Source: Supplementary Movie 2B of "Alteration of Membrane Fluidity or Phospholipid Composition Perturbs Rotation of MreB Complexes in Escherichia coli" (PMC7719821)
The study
The authors film the Rod complex, the machinery that builds peptidoglycan in the rod-shaped bacterium Escherichia coli, and test whether membrane phospholipids and membrane fluidity matter for it. MreB, a bacterial actin, is one of its components.

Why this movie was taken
It belongs to a temperature experiment on live cells carrying MreB-msfGFP (green, shows where MreB is). The strain is probably the mutant lacking anionic phospholipids (phosphatidylglycerol and cardiolipin); wild-type cells were also filmed in this experiment. Cells were grown at 37°C and mounted on an M9 agarose pad, then observed at 28°C (0 and 20 min) and 20 min after the objective was heated to 42°C. Which condition this file shows is not stated. Single panel, 21 frames; the printed counter runs from 0 to 60, probably seconds, so about 3 s per frame. No scale is given.

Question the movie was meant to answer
How does the MreB signal behave over time in a cell at the temperature used?

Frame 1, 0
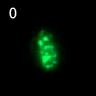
This is a single rod-shaped *E. coli* cell whose MreB-msfGFP is gathered into membrane-associated assemblies. In other work, MreB polymerises from ATP-bound monomers into short paired filaments (PMC4051119) that bind the inner face of the cytoplasmic membrane through amphipathic helices (PMC3163269), and tend to lie along its most curved direction, around the girth (PMC5854468). There they link to RodZ, MreC, MreD and the enzymes RodA and PBP2, which polymerise and crosslink new peptidoglycan. Synthesis by these enzymes pushes the filaments around the circumference at about 10–40 nm/s (PMC7089770), spreading wall insertion along the cylinder so the cell elongates without widening.

The experiment asks whether this motion depends on the lipid bilayer, using temperature to alter its fluidity, probably in a cell lacking phosphatidylglycerol and cardiolipin; the temperature here is not stated.

At the start, MreB is unevenly distributed: two compact patches sit toward one end, a short band lies across about half the cell's width near the middle, and a large irregular cluster occupies the other half, amid weaker foci and haze. The band fits circumferential filaments; the large cluster could be several unresolved filaments or an aggregate, and its centre is clipped at the display maximum, which exaggerates its breadth. The haze may be unassembled MreB or out-of-focus filaments. One frame cannot show whether any of these assemblies is moving.

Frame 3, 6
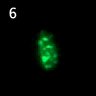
The MreB assemblies are beginning to rearrange locally while their overall layout holds. The midcell band changes most clearly: over both steps its continuous signal resolves into a brighter, shorter segment and a separate weak focus toward one side of the cell. That fits filaments sliding apart around the girth, but subunit loss from the middle of the band, or filaments tilting out of focus, would look similar. At the cluster's midcell-facing edge a curved strand shifts toward the opposite flank by about a tenth of the cell's width, an early hint that one filament group is already moving around the girth, and this favours several filaments packed together in the cluster. The cluster's apparent shrinkage is no evidence of loss, because its clipped signal would look smaller from fading alone.

The two patches near the opposite end hold position; one dims and the other keeps nearly the same shape. At the speeds known from other work (10–40 nm/s, PMC7089770), a filament would travel only about 0.06–0.24 µm in 6 s, around or below the resolution limit, so their stillness does not yet mean arrest. The cell-wide dimming is probably mostly photobleaching rather than MreB disassembly.

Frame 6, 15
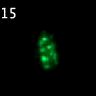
Some MreB assemblies now travel around the cell's girth while others stay put. The strand beside the large cluster separates as a distinct focus and shifts a little at each step toward the opposite flank, nearly perpendicular to the long axis, covering about a fifth of the cell's width in 9 s. If the cell is about 1 µm wide, that is roughly 20 nm/s, which fits filaments carried by active peptidoglycan synthesis better than random diffusion, though one short track cannot prove it.

The weak midcell focus stays nearly still at first, then brightens and shifts toward the other flank by clock 15. In other work, neighbouring Rod complexes also move in opposite directions, so these are probably independent machines.

The cluster contracts to a dense core with a small side focus, supporting the idea of packed filaments, while its core and the patches near the far end hold position. These may be stalled or not engaged in synthesis.

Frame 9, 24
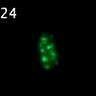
MreB filaments keep rearranging mainly across the cell's width, while the brightest assemblies remain anchored. The focus that left the large cluster advances toward the flank by about a tenth of the cell's width by clock 21, then stops. On the same 1 µm assumption that averages roughly 10 nm/s over the 9 s, half the earlier estimate. The complex may be pausing, but a filament following the curved wall would also look slower near the flank, and here it merges with a streak of MreB that is itself breaking up, which blurs the measurement.

The far-end patches are less static than I suggested: the one closer to midcell resolves into a short arm across the cell and a weak flank focus, while its neighbour dims and broadens. Circumferential filaments separating or turning would explain this; subunit exchange could too.

The cluster's core has stayed put for 24 s, and the main midcell focus has hardly moved since it condensed from the band by clock 9, which makes stalled or non-synthesising assemblies more likely there.

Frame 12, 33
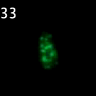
MreB filaments keep redistributing around the girth, and the main midcell focus, which I had called anchored, proves only partly so. It draws out within 3 s into a slightly oblique band joining its flank-side neighbour. Filaments converging or turning into line with the circumference would explain this; so would subunits adding between them.

Near the cluster, a weak focus on the opposite flank shifts inward step by step until it forms an arm reaching the core. It covers about a quarter of the cell's width in 9 s, roughly 25 nm/s if the cell is 1 µm wide, and runs opposite to the earlier track. This supports independent Rod complexes, although the core extending its own filament would look similar. The core itself holds place. At the far pole a faint focus also leaves its flank and moves inward, more slowly.

The patch nearest the far end splits into two foci lying side by side across the cell, as packed filaments parting would. Overall dimming continues, still probably bleaching.

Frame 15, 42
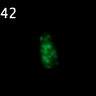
MreB assemblies keep moving around the girth, and the cluster's core, which I had called anchored, changes shape. The focus that was travelling inward comes to rest beside it, so by clock 39 the cross-cell arm has gone and the two appear as one oblique strand. The core also loses signal faster than the cell as a whole until clock 39, so some of its own filaments are probably sliding apart or exchanging subunits as well.

At midcell, the oblique band splits by clock 36. A neighbouring flank focus moves inward at each step, covering about a seventh of the cell's width in 9 s (near 15 nm/s for a 1 µm-wide cell), and joins the band's inner piece. The band's outer piece drifts the opposite way, and the faint focus near the far pole keeps moving inward at about 10 nm/s, also opposite to the first, so the cell as a whole has probably not shifted.

The resulting lengthwise strand need not be one filament along the axis: filaments on neighbouring hoops, passing side by side, could blur together. True tilting away from the circumference remains possible. On the opposite flank, a compact focus also spreads into a dim oblique chain, while the far-end flank patch stays put, perhaps stalled.

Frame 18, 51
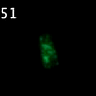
MreB filaments at midcell come back into line with the circumference as one of them crosses the cell. The lengthwise strand breaks up by clock 48, and by clock 51 a slightly oblique band spans more than half the cell's width, with a separate short segment beside it, also lying across the cell. The strand's inner piece becomes that segment: it can be followed at every step, past the band, over roughly 30% of the cell's width in 9 s, about 30 nm/s for a 1 µm-wide cell. This favours my earlier guess that filaments on neighbouring hoops had blurred together while passing. Remnants of the oblique chain on that flank are still separate at clock 48 and may add to the segment by clock 51, which would exaggerate the last step.

The cluster's core regathers into a compact signal with a short tail on the side where the incoming focus came to rest, and it brightens relative to the rest of the cell, so the loosening I described was partial and reversible. Small foci near both poles fade, one between clocks 45 and 48. Disassembly or movement out of focus could add to bleaching there, while the far-end flank patch persists in place, still probably stalled.

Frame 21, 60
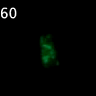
MreB filaments are still moving around the girth after a minute. The short segment beside the midcell band slows: it shifts toward the nearby flank by well under a tenth of the cell's width in 9 s (below 10 nm/s for a 1 µm-wide cell). As with the first focus I followed, this may be a pause or the foreshortening of a path that curves away near the flank. A neighbouring flank focus shifts inward by about a seventh of the width (near 15 nm/s), most of it by clock 54, so drift of the whole cell cannot explain both movements, which fit independent Rod complexes.

The midcell band narrows but stays across the cell, probably a longer-lived bundle. The cluster's core loosens again into a broader signal with a cross-cell arm, while the far-end flank patch, which I called stalled, dims and elongates along the flank from clock 57. Filaments on adjacent hoops separating, or subunit exchange, could explain that.

Rod-complex motion therefore has probably not arrested at this temperature, although some assemblies move little. One bleaching cell cannot identify the temperature or show how lipids affect speed.

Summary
In *E. coli*, MreB filaments bind the inner membrane around the girth and link to the Rod complex; in other work, peptidoglycan synthesis by RodA and PBP2 drives their motion. At clock 0, this cell's MreB lay in two patches toward one end, a midcell band and a large cluster. By 15 s the band had broken up and the cluster had been reduced to a core, while a focus from the cluster crossed toward a flank, where it stopped at about 21 s. From 24 to 33 s another focus moved the opposite way, later coming to rest beside the core, and the midcell band re-formed obliquely. From 33 to 51 s a focus left one flank and crossed about 45% of the cell's width, briefly blurring with the band into a lengthwise strand; by 51 s a cross-cell band had returned, and it persisted at 60 s. The tracks suggest roughly 10–30 nm/s while moving, if the cell is 1 µm wide. The core stayed in place while its shape changed. Signal fell to about a quarter, probably mainly by bleaching, so disassembly cannot be excluded.

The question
Partly answered. At this temperature MreB is dynamic: assemblies separate, join and shift, mostly across the cell's width, within seconds to tens of seconds, while some barely move. The clearest directional steps fall at 6–15, 24–33 and 33–51 s. Opposite movements argue against whole-cell drift. A companion cell from the same study (Video 5), filmed on the same 0–60 clock, gives a useful contrast: its MreB pattern hardly changed (pattern correlation over 30 s about 0.85, against about 0.4 here) although it dimmed to about a third. Bleaching alone therefore does not produce the remodelling. The motion fits active Rod complexes, but foci merge, and subunit exchange could mimic some shifts. The speeds rest on an assumed width and 3 s intervals. With temperature and strain unstated for both cells, the pair cannot show whether membrane fluidity or anionic lipids cause the difference.

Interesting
The midcell band recurs at nearly the same axial position (0, 33, 60 s). MreB could be returning to a marked site, perhaps the future division plane, where other work finds MreB interacting with FtsZ (PMC6946637). Low to moderate confidence, since chance is possible. Test: co-image FtsZ and align many cells.

The cluster's core changes shape repeatedly without leaving its place (15–60 s): one focus leaves beside it (0–15 s), another arrives (24–39 s), and its share of the signal dips and recovers (39–51 s). It may be a reservoir trading filaments with moving complexes, or a partial aggregate of the fusion. Moderate confidence in the persistence, low in the cause. Test: FRAP or single-molecule tracking, and an untagged MreB control by immunolabelling.

A small focus near the cluster-side pole moves outward by about a tenth of the cell's width during the first 15–20 s, then stays at the flank until 60 s while its surroundings dim. It may be an MreB complex that stalled where the wall curves toward the pole; its early movement makes immobile debris less likely, though the fading haze could shift its apparent place. Low confidence. Test: add a membrane dye, and compare with the PBP2 inhibitor mecillinam, which should leave a stalled focus unchanged while stopping mobile ones.

